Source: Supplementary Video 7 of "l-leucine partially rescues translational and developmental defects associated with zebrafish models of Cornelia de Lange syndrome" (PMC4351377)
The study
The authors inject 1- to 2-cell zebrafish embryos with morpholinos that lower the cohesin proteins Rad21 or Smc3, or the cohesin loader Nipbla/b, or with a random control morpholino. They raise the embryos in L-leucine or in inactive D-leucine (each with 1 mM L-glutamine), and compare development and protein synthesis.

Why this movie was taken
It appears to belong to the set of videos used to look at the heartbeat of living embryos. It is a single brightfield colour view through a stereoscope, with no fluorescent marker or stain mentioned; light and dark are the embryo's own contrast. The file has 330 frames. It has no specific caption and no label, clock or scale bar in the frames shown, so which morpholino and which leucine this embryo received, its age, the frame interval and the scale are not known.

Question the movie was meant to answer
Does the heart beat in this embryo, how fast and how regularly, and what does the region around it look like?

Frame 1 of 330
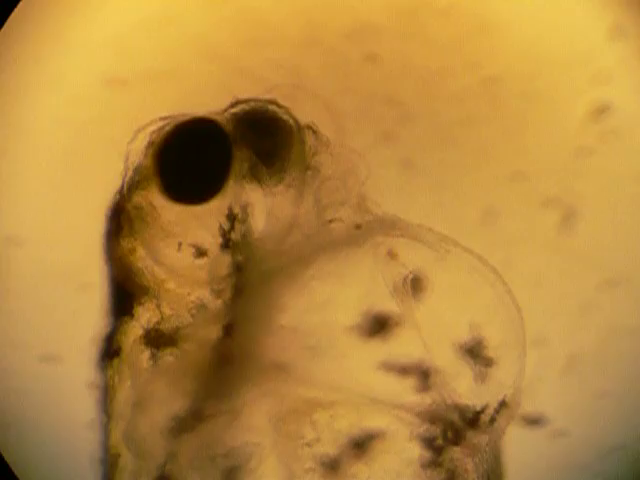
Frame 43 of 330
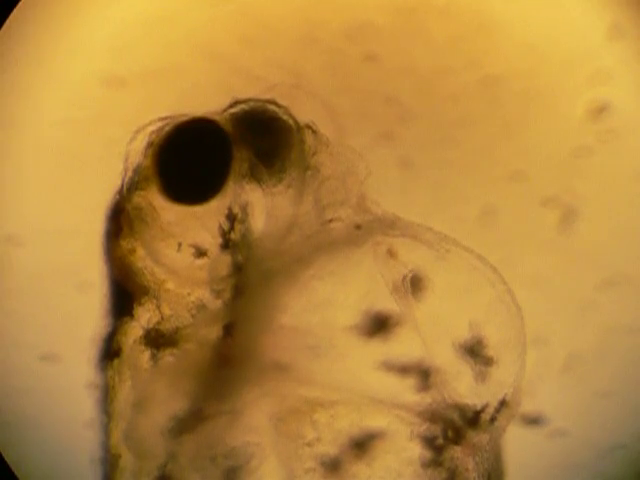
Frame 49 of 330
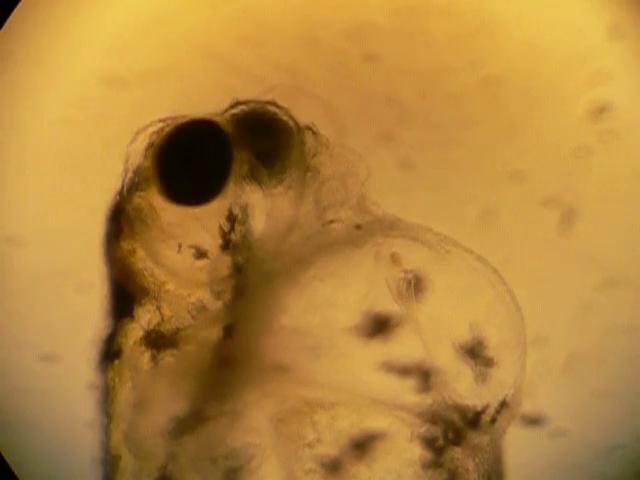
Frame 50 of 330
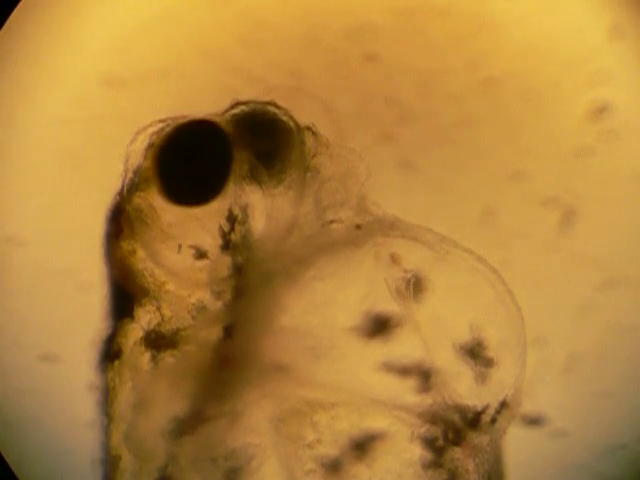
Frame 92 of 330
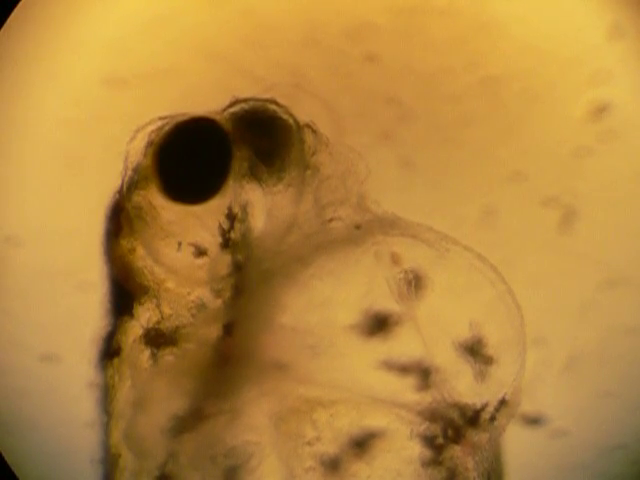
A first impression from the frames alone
The thin lower strand narrows before the upper part is shortest, once per beat. Seen in the frames (full-rate notes; barely resolved on the contact sheets): the lower strand becomes narrower and darker one to three frame steps before the upper part is shortest, and has largely recovered when the upper part is compact. Established: a normal heart activates from the venous end toward the outflow. Inference: this very thin, probably unlooped tube may still conduct from yolk to throat, so pacemaking and conduction polarity could survive a severe shape defect. A passive tug should peak with upper shortening rather than before it, but peak pulling speed, not peak shortening, could also give an early change.

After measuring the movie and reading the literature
Thin heart strand flicks sideways with each pull
In one zebrafish embryo with a heart drawn out into a thread, the thin lower part does not measurably narrow before the main contraction; in 11 of 11 beats measured it shifts sideways by about one pixel, within one frame of the moment the upper heart moves fastest.

The claimed early narrowing was not found, and whether the strand is electrically active could not be tested. What is seen, in one embryo, is a small sideways flick of the strand in 11 of 11 beats measured.

The embryo has a swollen heart sac crossed by a thread-like heart. A compact beating region lies near the throat, and a thin strand runs from it to the yolk. The first reader saw the strand become thinner and darker one to three frames before the upper heart was shortest, and suggested that activation still runs from yolk to throat.

The heart beats 15 times, 18-24 frames apart. Four beats, at the file start or near exposure and focus jumps, were left out. In the other 11, the lower strand moves left by about one pixel one to three frames before the upper heart is shortest. Empty sac shows no comparable motion. Minimum width falls in that window in only 2 of 11 beats for the lower strand and 3 of 11 for the upper, as chance would give, and greatest lower-strand darkness in 1 of 11. One site beside a pigment cell is darkest one frame early, as the reader said. The upper strand thickens by about a third when the heart is shortest; why is untested. A dark line stepping sideways might look narrower in still frames; that is inference.

A passive tug fits best. The flick is within one frame of the fastest upper motion in 11 of 11 beats; throat, chamber and strand all change in the same frame step; and the spot drifts slowly before the flick. Some measurements go the other way. On average the low strand reaches half its motion 0.45 or 0.85 frame before the chamber, depending on the template, and its motion energy peaks one step earlier. With one template the middle strand is last, so this is not an orderly wave from the yolk. I ran no paired test of the lead. A thread going taut or a brief twitch at the yolk end could both produce it.

No other movie could test the effect: 0 of 5 opened were measurable, including the thread-like heart of movie 6.

The source paper reports edema, malformation and slow heartbeat, and Fig. S7 plots the share of slow hearts, not contraction order. The nearest study opened describes unlooped beating hearts in nipbl morphants. A limited search found no account of this flick. Fast calcium imaging with a muscle marker in the strand would decide between tug and twitch.

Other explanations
1. Active contraction beginning at the yolk end (about 20%). For: the lower-strand lead and earlier energy peak; darkest at -1 at s=52. Against: minimum width in the early window in only 2 of 11 beats; middle strand latest with one template; spot drift precedes the flick, although that slow phase might itself be filling or an earlier chamber's contraction. Untested: calcium, myosin.
2. Registration or compression artefact (about 5%). For: beat-locked reference drift of 0.25 px in x and 0.66 px in y; compressed video; split-half energy is noisy at the yolk junction (0.25 at -6.5, values down to -0.23) and left melanophore (down to -0.55), so no timing can be read there. Against: empty sac and sac wall stay below 0.02 against strand peaks of 0.18-0.51; the shift is leftward low down at -2 and rightward higher up at 0.
3. Motion of a membrane fold or of fluid around the strand (about 10%). Against: the sac wall hardly moves. Not excluded.
The narrowing seen by eye may be a dark line stepping sideways by a pixel (inference).

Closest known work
Nearest opened: PMC3201921 (passages read). Same: nipbl-deficient zebrafish with beating, unjogged or unlooped hearts, edema and circulation defects. Different: no strand motion or contraction order in the passages read. What is left as new is only the one-pixel flick in one embryo.
PMC4351377 (source, passages read): slow heartbeat and edema, no contraction order.
PMC3197495 (passages read): linear, poorly contracting hearts after beta-lapachone; different cause.
PMC4043114 (passages read): cites the tbx5a heartstrings mutant; resemblance in name and shape only.
PMC3751826 (not opened; abstract opening): peristaltic contraction of the embryonic tube.
PMC9545960 (not opened; search result): sgo1 mutant with a cardiac function defect.

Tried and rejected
The first width and depth fits (8 beats) were refined over 11 beats; both use the same movie and are not independent. A first scan of the other movies returned nothing and was repeated with smaller boxes; low-frequency peaks in movies 1 and 6 look like drift and are not used as rates. Movie 6 strand timing failed, which is not evidence of absence. Single-beat width and depth extremes are noisy (SD 1.1-3.0 frames), so a narrowing much smaller than the SEM of about 0.2 px would be missed. The yolk junction was too noisy to time. The frame rate is unknown, so no beats per minute are claimed.

